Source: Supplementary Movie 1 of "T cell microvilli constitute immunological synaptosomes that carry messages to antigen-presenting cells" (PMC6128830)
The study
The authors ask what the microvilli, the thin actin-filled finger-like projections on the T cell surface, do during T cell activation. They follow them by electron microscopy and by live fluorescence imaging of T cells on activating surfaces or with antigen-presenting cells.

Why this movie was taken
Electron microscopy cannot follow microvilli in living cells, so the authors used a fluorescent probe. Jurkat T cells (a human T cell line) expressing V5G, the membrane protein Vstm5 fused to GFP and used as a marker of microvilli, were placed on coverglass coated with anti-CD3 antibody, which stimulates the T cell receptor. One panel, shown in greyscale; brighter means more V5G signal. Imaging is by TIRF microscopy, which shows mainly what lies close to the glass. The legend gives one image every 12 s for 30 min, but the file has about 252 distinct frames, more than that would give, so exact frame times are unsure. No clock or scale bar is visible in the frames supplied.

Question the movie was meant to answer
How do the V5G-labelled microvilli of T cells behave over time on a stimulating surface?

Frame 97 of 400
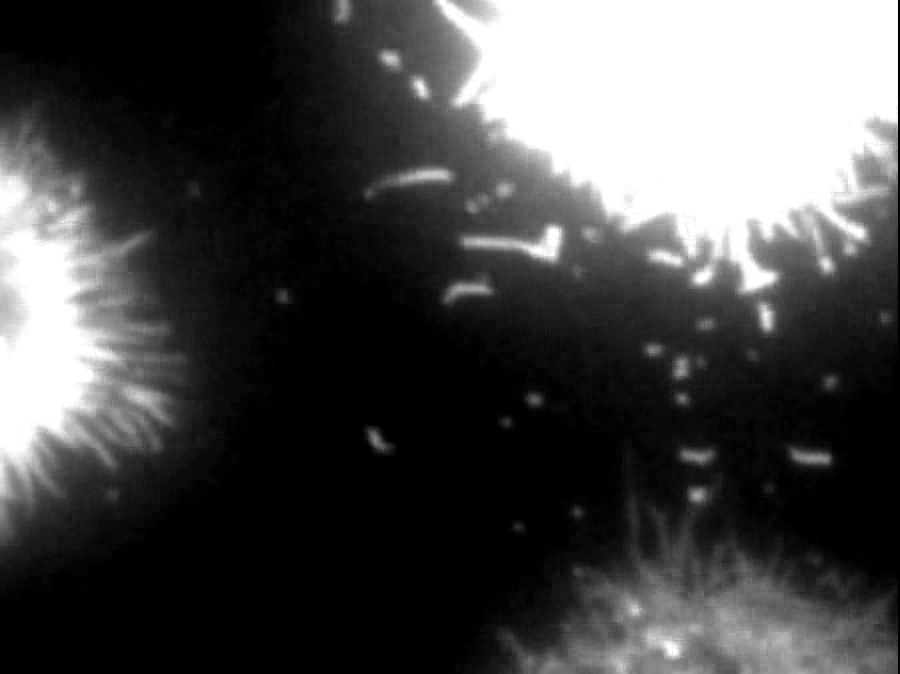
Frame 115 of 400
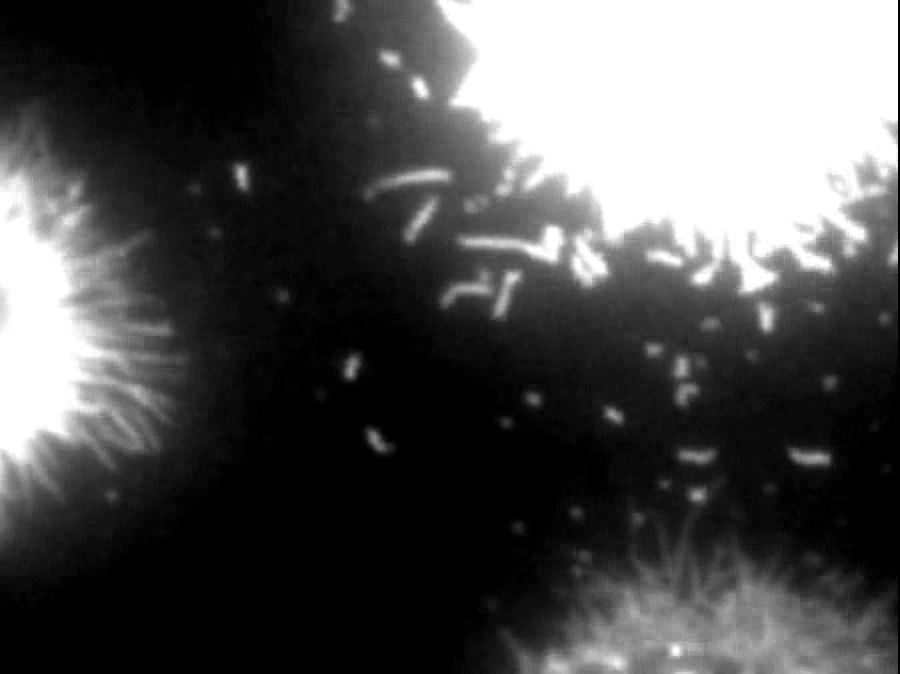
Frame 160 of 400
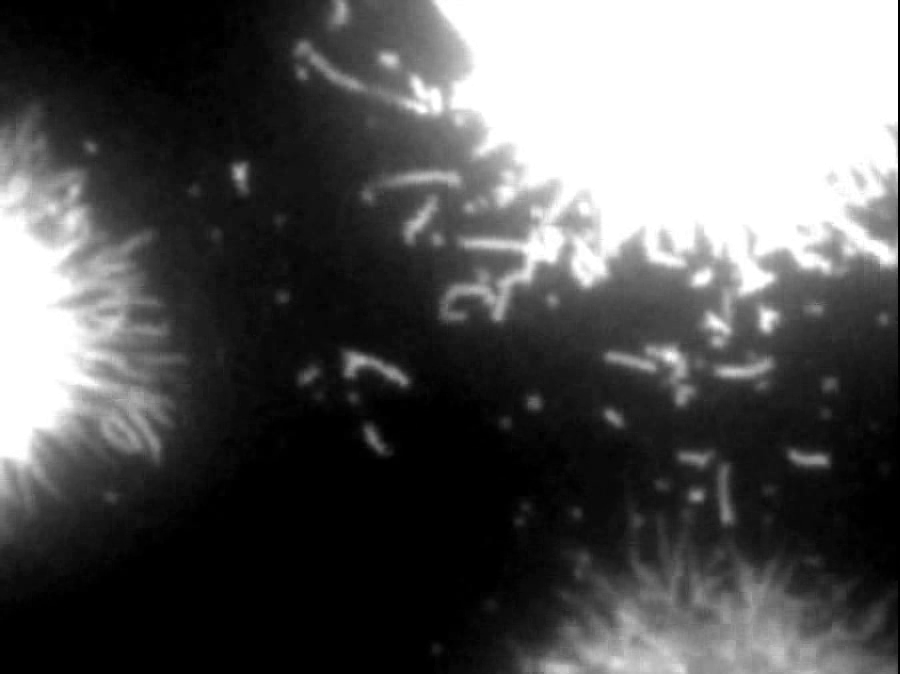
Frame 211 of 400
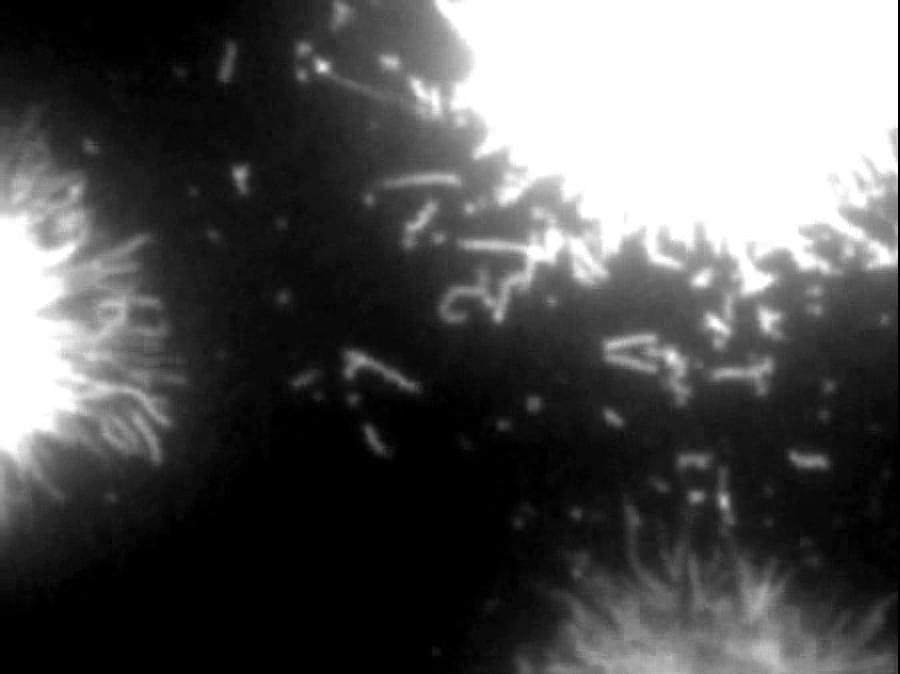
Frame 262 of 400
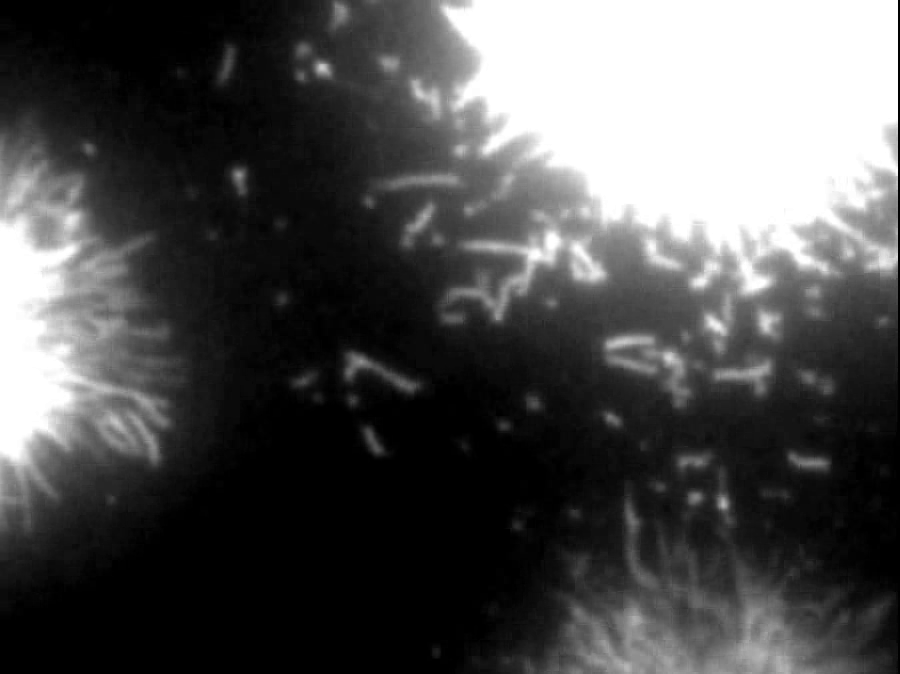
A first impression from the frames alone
A laid-down filament straightens and gathers into a bead on a thin thread. Seen: a long curved filament appears between frames 136 and 147 from deposits at the cell's corner. By 203-211 it is a faint straight line with a bright bead near its outer end and a separate spot beyond. Established: membrane tubes under raised tension or with a weakened actin core can pearl. Inference: the cell pulls on a filament gripped by anti-CD3, membrane drains into a bead, and the neck thins. This could be an intermediate of microvillus budding. Partial lifting of the shaft could also dim it.

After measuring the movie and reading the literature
Two shed T cell filaments gather into beads
In one movie, 2 of 10 thin membrane filaments left on the glass beside T cells each formed one bright bead while the rest of the filament dimmed; in one of the two, the label lost by the filament is about what the bead gained, and in the other most of it is unaccounted for.

First, what counts against the finding. Two of ten traced filaments formed a bead, in one movie, and 0 of 3 other movies repeat it. The first reader's decisive test, that signal lost from the shaft should reappear in the bead, fails for the reported filament: 29-39% is recovered and the bright inner stub vanishes too. The tests needed for mechanism (membrane and actin labels, depth, tension, ESCRT block) cannot be run on this file.

The bead itself is real. T cells on anti-CD3 glass leave V5G-labelled filaments. The reported one appears nearly whole in one acquisition step at frame 139. A spot brightens at frames 169-175, then at 193-199 the shaft dims abruptly and the spot becomes an intense bead. Nearby deposits keep about 95% of their signal, so fading and focus do not cause it. 'Straightens' is not well supported and 'thin' is unmeasurable at this blur. The bead later moves about 46 px cellward along the old track, so the glass did not hold it firmly. Retraction or lifting must explain much of this event.

A second filament, away from the saturated cell, is cleaner. After lying still it grows a mid-shaft bead from frame 168, both flanks dimming. Over the short interval to frames 184-200 its total falls to 0.90, within the 0.84-0.94 of five local controls; gain over loss is 0.52 raw and 0.75-1.57 after correction. That is compatible with transfer from shaft to bead, but does not establish a balance; over longer intervals fading makes the ratio uninformative. Eight other filaments did not bead; my window test gave false alarms among them, settled only by viewing. A filament in Movie 4 breaks with large signal loss.

I favour redistribution of label into a bead, of the pearling kind, for the second filament, and a mixture with recoil for the first. Whether membrane or only V5G moved is unknown. Neither bead was seen to pinch off.

The source paper describes fragmentation during and after disconnection, shows beaded intermediates by SEM, and supports enzyme-driven cutting by knockdown. Its stills of this movie end at 660 s, before the event, and I found no live bead growth or label budget in what I read. Tension-driven swellings that move along membrane tubes are known from migrasomes, and the same group's review draws that parallel. What is left as new is small: a one-label time course of beading on two shed T cell filaments.

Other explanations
1. Recoil, retraction or lifting of the shaft, bead as last adherent patch: about 50% as the main cause in filament 1 (most signal and the stub are lost; bead later moves cellward); about 15% in filament 2, whose ends stay in place. Against it alone: both beads gain signal.
2. V5G protein moving to a swelling without membrane flow: about 20%; one label cannot separate it. Tetraspanin 4 does this in migrasomes.
3. TIRF depth change only (bead down, shaft up): about 15%; needs gain and loss to match by chance in filament 2.
4. Folding into a ball: about 5-10%; filament 2 barely shortens, filament 1 keeps a faint full-length trace.
5. Bleaching, focus, drift or compression: under 5% as cause of the bead, since the nine comparison objects of a check do not brighten; but fading limits the budget.
6. Vps4/Arrdc1 budding intermediate: compatible, untested; no pinching-off of either bead was seen.

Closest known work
Nearest: PMC9950420 (passages opened): migrasomes; a tension jump makes local swellings at random sites on membrane tubes, which can move along the tube, TSPAN4 is recruited later. Same form and motion. Different: other cells, membrane dye plus protein, tension controlled. Left as new: one-label time course of beading on filaments shed by T cells (n = 2).
PMC6128830 (source, opened): fragmentation and SEM beading; no live intensity budget or moving bead.
PMC10205730 (passages opened): same group; V5G protrusions fragment in kinapse, Vps4-dependent shedding, actin stabiliser inhibits release; no bead kinetics in those passages.
PMC11900186 (passages opened): tension or hypotonic bulging of retraction fibres, over 80% at junctions; here mid-shaft in filament 2.
PMC6682677 (passages opened): likens T cell microvilli particles to migrasomes and neutrophil trails.
PMC7018976 (abstract only): theory of beaded nanotubes.

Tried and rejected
Strict conservation in filament 1: failed (0.29-0.39). Shaft thinning by width: uninformative. Whole-field automated screen: listed the filament 1 bead but not filament 2, so its silence elsewhere means nothing. Ten-filament window test: flags filaments 1 and 2 but also others (a diag 1.45, d bar 1.27, e arc 1.16, c lower 2.54 in a best window); on viewing, a lengthens at its end and c, d and e form no bead, so the test is not specific and the 2 of 10 count rests on viewing plus kymographs. In group c a bright corner node, present from frame 158 or earlier, outlasts its flanks; not counted because its growth was not measured. Lower-filament box control too noisy. Movie 4 budget: summed signal fluctuates nearly two-fold before breakage, so qualitative only.

